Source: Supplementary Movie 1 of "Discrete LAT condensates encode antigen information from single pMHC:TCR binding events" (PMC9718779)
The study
The authors place live T cells (generally primary mouse T cells with the transgenic AND receptor) on a glass-supported lipid bilayer that stands in for an antigen-presenting cell. The bilayer carries peptide-MHC (pMHC), the ligand of the T cell receptor (TCR), and the adhesion protein ICAM-1. They image single molecules by TIRF microscopy and study early TCR signalling.

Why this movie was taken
It is part of the basic description of the single-molecule imaging. His-tagged MHC loaded with the agonist peptide MCC(C), labelled with the dye Atto647, is attached to a Ni-NTA bilayer underneath a T cell. Single grey-scale panel; bright signal is Atto647-labelled pMHC. The T cell itself is not labelled in this view. The coloured circle and any line are overlaid marks, apparently from spot tracking; their colours are not explained. The printed clock runs from 0.00 to 9.95 s over 200 frames, about 0.05 s apart. Scale bar 1 µm.

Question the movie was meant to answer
How does a single pMHC molecule move in the bilayer beneath a T cell over about 10 s?

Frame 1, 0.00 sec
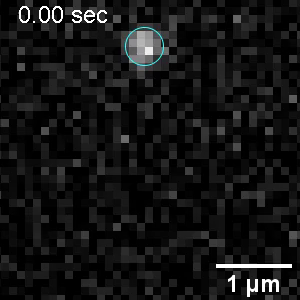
A single agonist pMHC sits in the fluid bilayer beneath a T cell, either free or held by a TCR, and one frame cannot yet say which. The bilayer stands in for the antigen-presenting cell: His-tags anchor the MHC to Ni-NTA lipids, so an unbound pMHC should drift with its lipids, while ICAM-1 can engage LFA-1 on the T cell and help keep the two membranes close. When a TCR crosses that narrow gap and binds the MCC(C) peptide, the ligand becomes coupled to a receptor in the crowded, actin-supported T cell membrane. In other supported-bilayer work, this slows pMHC sharply, typically from around a square micrometre per second or somewhat less to many times slower, and AND TCR can hold MCC peptide for tens of seconds. The experiment therefore uses ligand mobility to report binding.

Here one Atto647-pMHC forms a compact, roughly diffraction-limited spot, with no second clear molecule across almost 4 µm of membrane, as expected at sparse ligand density. Its compactness suggests little movement during the exposure, though a short exposure would also freeze a free molecule. The T cell and its TCRs are unlabelled, so binding must be inferred from the steps that follow.

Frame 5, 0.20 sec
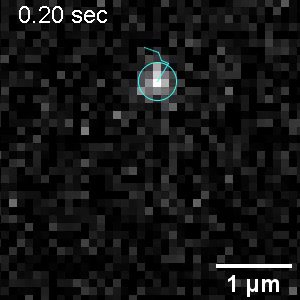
The pMHC is diffusing laterally in the bilayer, which favours a molecule that is free, at least for now, over one stably held by a TCR. The tracked Atto647-pMHC takes four steps of about 0.2, 0.1, 0.1 and 0.3 µm, turning sharply before the last, and ends roughly 0.5 µm from its start after 0.2 s. Unequal steps with changing direction fit thermal motion of the lipid anchor. Actin flow in T cells, typically around 0.1 µm/s, would carry a coupled receptor only about 0.02 µm in this time.

These steps imply a diffusion coefficient near 0.2 µm²/s, though four steps fix it only to within a factor of two or so. That is slowish for free ligand but fast for a TCR complex. Chance, crowding under the T cell or several Ni-NTA anchors could explain it, and very brief contacts remain possible. The compact spot at the start was therefore not evidence of immobility.

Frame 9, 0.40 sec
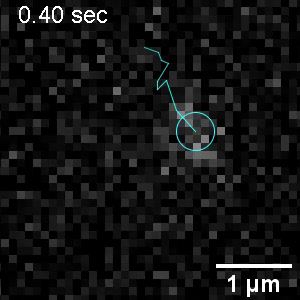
The pMHC is still diffusing freely in the bilayer, with no sign that a TCR has captured it. It first makes a short step of about 0.1 µm, doubles back by nearly 0.2 µm, then takes two long steps of roughly 0.4 µm, ending about 1.3 µm from its start. All eight steps together raise the estimated diffusion coefficient to about 0.3 µm²/s, so the earlier, slower value was probably partly chance. The long steps need no change of state or active transport: they run in similar directions, but thermal motion can do that, and at several µm/s they far outpace actin flow.

The molecule's signal is compact at 0.35 s but dim and spread over more than half a micrometre at 0.40 s. Probably the pMHC travelled far during that exposure, smearing its photons along its path; dye blinking could add to the dimming. The last position, and therefore the last step, is less certain.

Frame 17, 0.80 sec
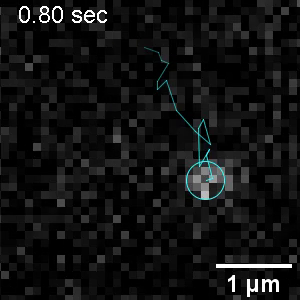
The pMHC is still wandering freely in the bilayer, and no TCR has held it for more than perhaps a single frame. Eight steps of about 0.1 to 0.5 µm carry it forward, back and forward again, so roughly 2 µm of travel leaves it only about 0.65 µm from where the interval began. Such reversals are what a thermally jostled lipid anchor produces, and they weaken any idea of steady transport. All 16 steps now give an apparent diffusion coefficient of about 0.35 µm²/s, with no clear slowing.

The final step is short, about 0.1 µm, but similar pauses at 0.55 and 0.70 s were each followed by a jump of 0.3 to 0.5 µm, so it does not show capture. The signal is stretched at 0.45 s and compact and brighter again by 0.55 s. That rules out permanent bleaching at 0.40 s and supports the motion-smearing explanation, though blinking remains possible.

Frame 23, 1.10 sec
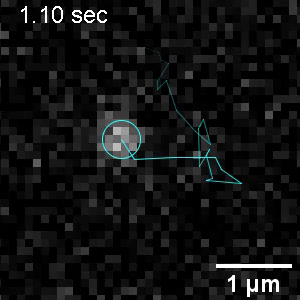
The pMHC is still free, and its fastest diffusion so far argues strongly against a stable TCR bond. The short step at 0.80 s was no capture: the ligand next jumps nearly 0.5 µm, partly doubles back, then makes two consecutive steps of about 0.5 µm in almost the same direction. It ends about 1.2 µm from where the interval began, after roughly 2.3 µm of travel. That run reaches about 10 µm/s, far beyond actin flow, and independent thermal steps can line up by chance.

These six steps alone give about 0.9 µm²/s, and all 22 give about 0.5 µm²/s, so the earlier "slowish" value now looks more ordinary for free bilayer-anchored ligand. The speed-up may be chance; less drag from crowding or the end of fleeting contacts are also possible, but six steps cannot separate these. The signal is compact at 0.95 s, just before the run, and stretched roughly along the run at 1.00 s, consistent with motion during the exposure.

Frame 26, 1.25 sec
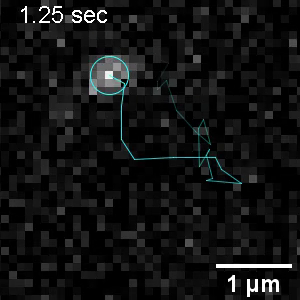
The pMHC is still diffusing as free ligand. Three steps of about 0.4, 0.3 and 0.2 µm carry it nearly 0.9 µm from where the interval began, much too far for a stably TCR-bound complex, judging from other bilayer work. The run lies roughly at right angles to the long one before it, so no single steady flow explains both. The molecule has also looped back to about 0.6 µm from its starting point at time zero, as a random walk can.

These steps give about 0.55 µm²/s, and all 25 still average about 0.5, so the earlier burst was probably at least partly chance. The steps do shorten in order, but three chance steps do so one time in six, and even the last is too long to suggest capture. The signal stretches along the path at 1.15 s, then becomes more compact and brighter as the steps shorten, further supporting motion-smearing.

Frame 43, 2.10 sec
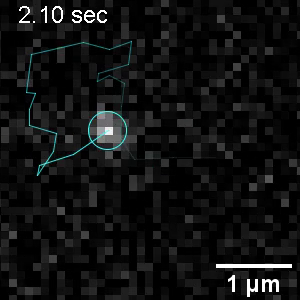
The pMHC is still free ligand, wandering widely under the T cell with no stable TCR capture. Over 17 steps it travels about 5.6 µm along a broad loop yet ends only 0.7 µm from where the interval began, within about 0.2 µm of ground it crossed roughly a second earlier. Steady actin flow would not bring it back like this; a random walk can.

The steps give about 0.65 µm²/s, and all 42 give nearly 0.6. Two short steps at 1.30–1.35 s and three of 0.1–0.2 µm at 1.70–1.80 s could hide fleeting receptor contacts, but chance produces such pauses and each gives way to longer steps. The largest jump, about 0.7 µm at 1.60 s, is expected roughly once in so many steps. The signal at 1.55 s already spreads toward that landing point, supporting movement of one molecule, although its exact step length is uncertain. At 2.10 s the signal is compact again, but after two steps of about 0.5 µm that alone does not show binding.

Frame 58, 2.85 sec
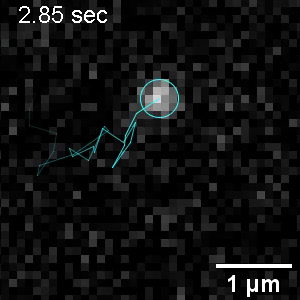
The pMHC is still free, but for about 0.6 s its random walk happens to cover little ground. The twelve steps up to 2.70 s total about 3.3 µm, yet the molecule is then only 0.3 µm from where the interval began. It next moves nearly 0.8 µm away in 0.15 s, too fast for a stable TCR bond.

A capture would have shortened the steps themselves, but most remain 0.3–0.5 µm. The few near 0.1 µm are isolated, each followed by a longer step. The fifteen steps give about 0.45 µm²/s and all 57 about 0.55, so mobility has not clearly changed.

Chance would give so little net travel in roughly one run in thirteen. Transient corralling by crowded contacts, such as LFA-1–ICAM-1 bonds, is possible but unproven. Smeared signals, as at 2.20 s, blur the estimated position, so some sharp reversals may be localization error. Averaging over each exposure also shortens the apparent steps: compared over several frames, the track so far gives about 0.7 µm²/s, so the single-step values are probably underestimates.

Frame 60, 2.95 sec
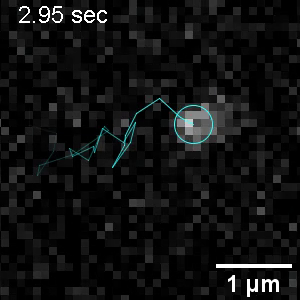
The pMHC is still diffusing as free ligand, moving farther from the small patch where it had lingered, so any corral there was at most temporary. Two steps of about 0.4 and 0.2 µm carry it nearly 0.6 µm in 0.1 s, too far for a stably TCR-bound ligand. They turn roughly at right angles to the preceding run, as a random walk readily does. All 59 steps still give about 0.55 µm²/s.

The shorter last step is not evidence of capture. The signal is bright and compact at 2.90 s, but at 2.95 s its peak is dimmer and it spreads over almost 1 µm, brightest near the previous position with a faint extension ahead. Probably the molecule moved during the exposure, so the tracked position is a time average and the step length is uncertain. A second labelled pMHC passing nearby is unlikely, because the total light stays within the range of one molecule.

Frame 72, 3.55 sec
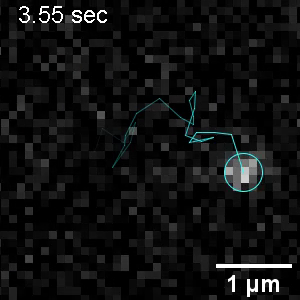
The pMHC is still free ligand, but for about 0.55 s it diffuses more gently before a jump of about 0.5 µm at 3.55 s. The first eleven steps, mostly 0.15–0.25 µm, give about 0.25 µm²/s, half the running average, and the molecule's signal stays mostly compact in this stretch, as slower motion predicts. Unlike the earlier lingering, the steps themselves have shortened, so local drag from crowding or fleeting TCR contacts is possible. Yet none is below about 0.1 µm, too mobile for a stable TCR complex. All twelve steps give about 0.35 µm²/s, a value chance alone would undercut about one time in ten; all 71 average about 0.5.

At 3.40 s the pMHC lies only 0.1 µm from its 2.95 s position, then moves about 0.8 µm away. It did not continue along the faint extension seen at 2.95 s, so that smear was more likely a brief out-and-back excursion within one exposure than the start of a lasting move.

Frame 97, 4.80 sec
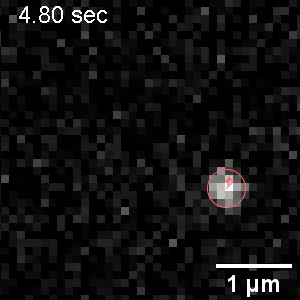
The pMHC has switched abruptly from free diffusion to a slow, tethered state, most likely because a TCR has captured it. The jump to its 3.55 s position was apparently its last free step, so that arrival probably marks the capture; the tracking mark also changes at the next frame, 3.60 s. It then moves only about 0.3 µm net in 1.25 s, where free diffusion at about 0.5 µm²/s would typically give 1.6 µm. Its apparent diffusion is now at most a few hundredths of a µm²/s, partly localization error.

The complex shifts about 0.2 µm by 3.95 s, then jitters within roughly 0.1 µm. Actin transport is neither shown nor excluded: mean flow in other T cells, about 0.09 µm/s (PMC2912367), would add only about 0.1 µm here. The signal becomes more concentrated by 4.20 s, as expected when photons are no longer smeared along a path.

A bilayer defect could also trap it, but unlike the earlier pauses, this one persists. A TCR bond would, from other work, allow ITAM phosphorylation and ZAP-70 recruitment (PMC3701909), neither visible here.

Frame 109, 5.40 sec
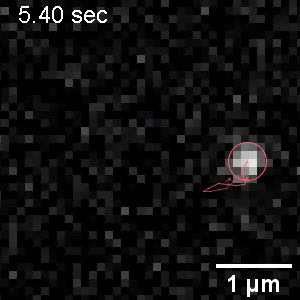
The pMHC is still slow and probably still TCR-held, but the complex now roams more than in the previous second. It slips about 0.3 µm to one side by 4.95 s, returns past its old site by 5.20 s, then turns and ends 0.45 µm from where the interval began. The largest steps are about 0.2 µm. The twelve steps give roughly 0.07 µm²/s, several times below the free value, and the signal stays compact. Free diffusion would typically carry it about 1 µm in 0.6 s.

This roaming weakens the idea of a fixed bilayer defect: a ligand leaving one should move fast again, whereas a TCR can carry its ligand as it diffuses in the T cell membrane. "Tethered" in my last note was therefore too strong. The swings are faster than typical actin flow, which would carry a receptor only about 0.05 µm in this time, so diffusion dominates them. Possibly the receptor escaped a temporary cytoskeletal or protein corral; release and rebinding within a frame or two also remains possible.

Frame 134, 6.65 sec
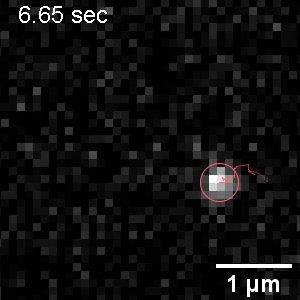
The pMHC remains slow and probably TCR-held, now for about 3.1 s, with the complex drifting through the T cell membrane in short excursions and pauses. It moves about 0.35 µm from 5.40 to 5.60 s, partly returns, then lingers within roughly 0.1 µm until 6.00 s. It next shifts about 0.4 µm the other way by 6.45 s and settles again. Mobility is roughly 0.04 µm²/s, about ten times below free ligand, and its signal stays compact.

The traced path shows no step above 0.2 µm, which weakens the idea of release and rebinding, though a gap of one frame could hide. The complex has come back to within about 0.15 µm of its 4.80 s position, as slow diffusion allows; actin flow near 0.1 µm/s would shift it only about 0.2 µm over that time, too little to detect here. The pauses may reflect cytoskeletal or protein corrals, but chance could produce them too. Such persistence fits the AND–MCC dwell times of about 54 s measured in other work (PMC3701909); whether this receptor is signalling is not visible here.

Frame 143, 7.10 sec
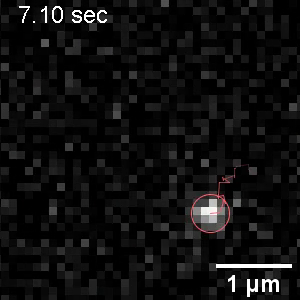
The pMHC remains slow and is probably still TCR-held after about 3.5 s, with the complex creeping away from its last resting spot. It shifts about 0.15 µm by 6.70 s, barely moves until 6.80 s, then makes short, partly backtracking steps to end about 0.4 µm from its 6.65 s position. Each step is below 0.2 µm and together they give about 0.05 µm²/s, unchanged from before; free ligand would typically travel nearly 1 µm in this time.

Although the movement is mostly in one direction, its net speed of nearly 1 µm/s is well above typical T cell actin flow. Slow diffusion alone would carry the complex this far roughly one time in seven. The pause ending at 6.65 s was therefore brief, giving little support for a corral.

The signal spreads slightly along the direction of travel at 6.70 s while its total light stays within the usual range, so movement during the exposure explains it and nothing suggests release.

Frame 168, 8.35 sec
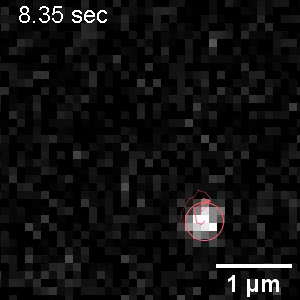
The pMHC remains slow and is probably still TCR-held, now for about 4.8 s, with the complex wandering locally. It continues its earlier run for another 0.4 µm until 7.30 s, loops back by 7.70 s, then stays within roughly 0.1 µm until about 8.15 s. It next moves 0.3 µm in 0.2 s, ending only about 0.15 µm from its 7.10 s position. The run was therefore not sustained transport, although a drift at the pace of actin flow would be hidden by this wandering.

Traced steps are no larger than about 0.2 µm. Mobility is roughly 0.07 µm²/s, still well below the free value, with no sign of release. From 8.25 s the compact signal is about a quarter brighter, too little for a second pMHC joining; a change in the dye's state or orientation is one guess. The 0.4 s pause could be a brief corral or contact with the cortex, but slow diffusion also produces such pauses.

In other primary T cells, LAT condensation follows TCR activation after tens of seconds on average (PMC13643308), so this bond may still be in the proofreading stage; no downstream signal is visible here.

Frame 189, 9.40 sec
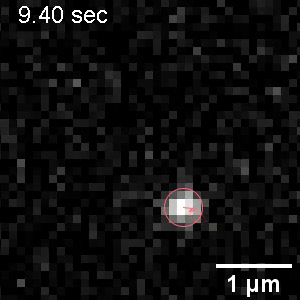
The pMHC is still slow and probably TCR-held, now for about 5.8 s, and the complex has become quieter than in the previous few seconds. It makes short, turning moves of up to about 0.15 µm until 8.90 s, then stays within roughly 0.1 µm until just before 9.40 s, when it steps aside by about 0.1 µm. It ends about 0.35 µm from its 8.35 s position, where free ligand would typically have gone about 1.4 µm. Mobility is roughly 0.02–0.03 µm²/s, near that of the first second after capture.

The receptor may be briefly hindered by the actin cortex or neighbouring proteins, or chance may have lined up several small steps. This pause lies about 0.2 µm from the last one, so a single fixed bilayer defect explains the pauses poorly. The signal stays compact and keeps the extra brightness it gained at 8.25 s, so that change was not a flicker, and nothing indicates release. Known proofreading models give weight to such long-lived bonds, because they allow more signalling steps before the ligand leaves.

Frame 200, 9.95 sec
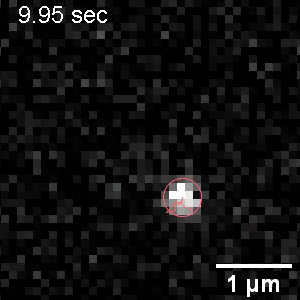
The pMHC is still slow and probably TCR-held as the movie ends, about 6.4 s after capture. The complex barely moves until 9.60 s, edges about 0.25 µm to one side by 9.75 s, then turns back to finish about 0.15 µm from its 9.40 s position. Free ligand would typically travel about 1 µm in this time. Mobility is roughly 0.03 µm²/s, so the recent quiet spell continues.

The movie thus shows one molecule in two states: about 3.5 s diffusing at roughly 0.5 µm²/s, then an abrupt, sustained drop of about tenfold. That drop is the evidence for binding, though with the T cell and its TCRs unlabelled, other traps are less likely but not excluded. In other work on this system, only agonist and not null pMHC entered the slow state (PMC3701909). Across the slow phase the complex ends about 0.9 µm from its capture site, a distance slow diffusion easily covers; actin drift near 0.1 µm/s would not show against it. The signal remains bright and compact, so neither unbinding nor bleaching is seen. If this is a TCR bond, 6.4 s is only a minimum for its lifetime, compatible with the roughly 54 s mean reported for AND–MCC in that study.

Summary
A T cell searches a neighbouring membrane for rare agonist pMHC. Here the ligand is anchored in a fluid bilayer, so it diffuses with its lipids until a TCR in the closely apposed T cell membrane grips it. It then moves as slowly as the receptor.

From 0 to 3.55 s, the single pMHC wandered freely at about 0.5 µm²/s from single steps, or about 0.65 µm²/s over several frames, where smearing during the exposure matters less. It reversed and looped back over its own ground. Pauses and a gentler spell at 3.0–3.5 s did not last.

At 3.55–3.60 s it slowed abruptly, most likely because a TCR captured it. Until 9.95 s it crept at roughly 0.02–0.07 µm²/s with a compact signal, alternating short excursions and rests. No directed transport is evident, but drift at the pace of actin flow, near 0.1 µm/s, would be hidden by this wandering. Neither release nor bleaching was seen, so the slow state lasted at least 6.4 s. In other work, AND–MCC complexes last about 54 s on average and recruit ZAP-70 (PMC3701909), but this movie shows no downstream signalling.

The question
The pMHC moves in two regimes: fast, random diffusion for about 3.5 s, then slow, local wandering for 6.4 s, with a drop of about tenfold between them. The movie answers the question of movement clearly for this one molecule. The long steps at 1.10 and 2.95 s show the free state, and the short, tangled paths at 6.65 and 9.95 s show the slow one. The last long step ends at 3.55 s and the tracking mark changes at 3.60 s; the authors' movie description calls this a transition to a bound state underneath a T cell. The cause is answered only partly within the movie: TCR binding is the best explanation, and elsewhere a slow fraction appears only under T cells and only with agonist peptide (PMC3701909), but the receptor is unlabelled here, and one molecule cannot give a population's behaviour or bond lifetime.

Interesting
The free ligand searched for at least 3.5 s before stable capture. If it was under the cell all that time, which the unlabelled cell cannot show, it probably passed many receptors, so most encounters may fail, perhaps because the membranes are too far apart or the orientation is wrong. I am moderately confident; imaging labelled TCR, the cell edge and membrane spacing alongside pMHC would test it.

Mobility halved at 3.0–3.5 s, just before the last jump and capture. This could reflect fleeting TCR contacts or a crowded, close-contact zone, but I have low confidence: an equally slow run of eleven steps would appear somewhere in the free track about half the time by chance. Many tracks aligned to capture, compared with null-peptide pMHC and ICAM-1-free bilayers, would show whether it recurs.

The slow state also varied, roaming near 0.07 µm²/s around 5 s but only 0.02–0.03 µm²/s around 9 s. The receptor may enter and leave cortical corrals, or localization error and chance may explain it; confidence is low to moderate. The signal also became about a quarter brighter at 8.25 s and stayed so, too little for a second pMHC and perhaps a change in the dye, shortly before the quiet spell. Whether the two are linked is unknown. Actin inhibition and fixed-particle controls could separate these.

